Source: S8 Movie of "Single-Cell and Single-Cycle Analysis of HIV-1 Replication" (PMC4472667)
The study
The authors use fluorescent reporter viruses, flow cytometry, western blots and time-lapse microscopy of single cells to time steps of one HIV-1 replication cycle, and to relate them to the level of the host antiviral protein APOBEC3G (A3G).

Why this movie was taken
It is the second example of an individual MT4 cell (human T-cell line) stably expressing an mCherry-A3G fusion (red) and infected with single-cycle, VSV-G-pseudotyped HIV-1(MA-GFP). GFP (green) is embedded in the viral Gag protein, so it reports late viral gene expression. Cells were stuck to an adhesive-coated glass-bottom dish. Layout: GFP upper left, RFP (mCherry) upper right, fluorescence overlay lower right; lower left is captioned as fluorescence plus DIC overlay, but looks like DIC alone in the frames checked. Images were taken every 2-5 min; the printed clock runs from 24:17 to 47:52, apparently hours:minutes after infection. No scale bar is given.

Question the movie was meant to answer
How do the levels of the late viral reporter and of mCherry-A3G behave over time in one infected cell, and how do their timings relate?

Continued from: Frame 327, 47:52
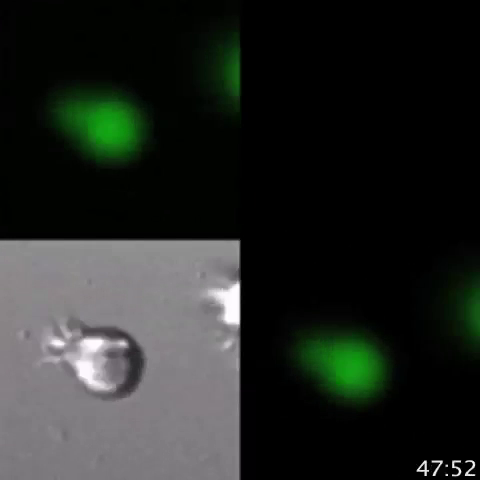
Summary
A3G is a host antiviral protein that, in other work, HIV-1 Vif sends to the proteasome; Vif and Gag both depend on Rev-exported RNA. This infected T cell starts with strong mCherry-A3G and no visible MA-GFP (24:17). Until 34:20, detectable A3G swings up and down within tens of minutes: it drops out at 25:09, 26:01, 26:45 and 27:28, fills nearly the whole rounded cell at 28:03, then persists as a patch usually opposite the protrusions. These swings are too fast for destruction and resynthesis, and compact cells can be dark, so cell height, focus and polarity probably act on a signal close to the display threshold. Gag rises above background at about 32:15 and is a faint diffuse glow by 34:07, while A3G is still bright. A3G breaks into a thin ring at 34:16-34:20, is gone by 34:25 and never returns, even when the cell rounds (35:34, 38:06, 46:42). Gag accumulates to the end: its summed signal rises steadily to 43:01 and nearly doubles again by 47:52, with short-term changes from compaction and spreading on top. The cell repeatedly builds and withdraws fronts, briefly meets or nearly meets neighbours at 47:17, and remains intact and motile at 47:52. Vif-driven degradation probably explains the lasting A3G loss.

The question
The movie answers this partly. It clearly shows opposite end states: A3G-positive, Gag-negative at 24:17, and Gag-positive, A3G-undetectable from 34:25 to 47:52. Both reporters are visible together at 34:07. Detectable Gag (about 32:15) precedes lasting A3G disappearance (34:25) by roughly two hours. Persistence is the strongest evidence: earlier dropouts reversed within about 25 minutes, while this one lasts over 13 hours. The true order is less certain, because the display floor and the rapid swings hide when A3G first declined, and GFP maturation delays Gag detection. The order is also not fixed: in the companion MA-GFP cell (S7), A3G is already falling before Gag can be detected and drops out while Gag is barely visible. In the two cells carrying the Nef:GFP reporter (S5, S6), A3G is lost about two to three hours after GFP appears. In S5 a neighbour without GFP still shows mCherry-A3G hours after the infected cell lost it, which argues against bleaching. No Vif-mutant control is shown, so Vif's role is not tested.

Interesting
First, no division is seen over 23.5 hours, and the rounded body looks modestly wider at 46:42 than at 34:07. A viral cell-cycle block is possible, though flattening or poor attachment could also explain this. In other cell lines Vif causes a long pseudo-metaphase arrest and Vpr a milder prometaphase delay [PMC11906157]; this cell keeps re-spreading, so a prolonged rounded mitotic arrest looks unlikely. Confidence is low. A chromosome marker or FUCCI imaging with Vpr- and Vif-mutant viruses would test it.

Second, A3G usually lies opposite the protrusions from 28:11 until its loss. It may simply mark thick rear cytoplasm, or be concentrated there in RNA–protein complexes. I am fairly sure of the polarity, not of its cause. Confocal imaging with a free cytoplasmic fluorophore and a P-body marker would separate these.

Third, Gag stays diffuse and follows cytoplasm into protrusions for about 15 hours, without a visible rim or puncta. In other polarised T cells Gag-YFP collects at the rear uropod [PMC2965768], which is not evident here. Much of it may remain cytosolic, perhaps because the GFP insertion in MA slows membrane binding, but blur could hide assembly. Confidence is moderate to low. TIRF, membrane fractionation and comparison with untagged Gag would test it.

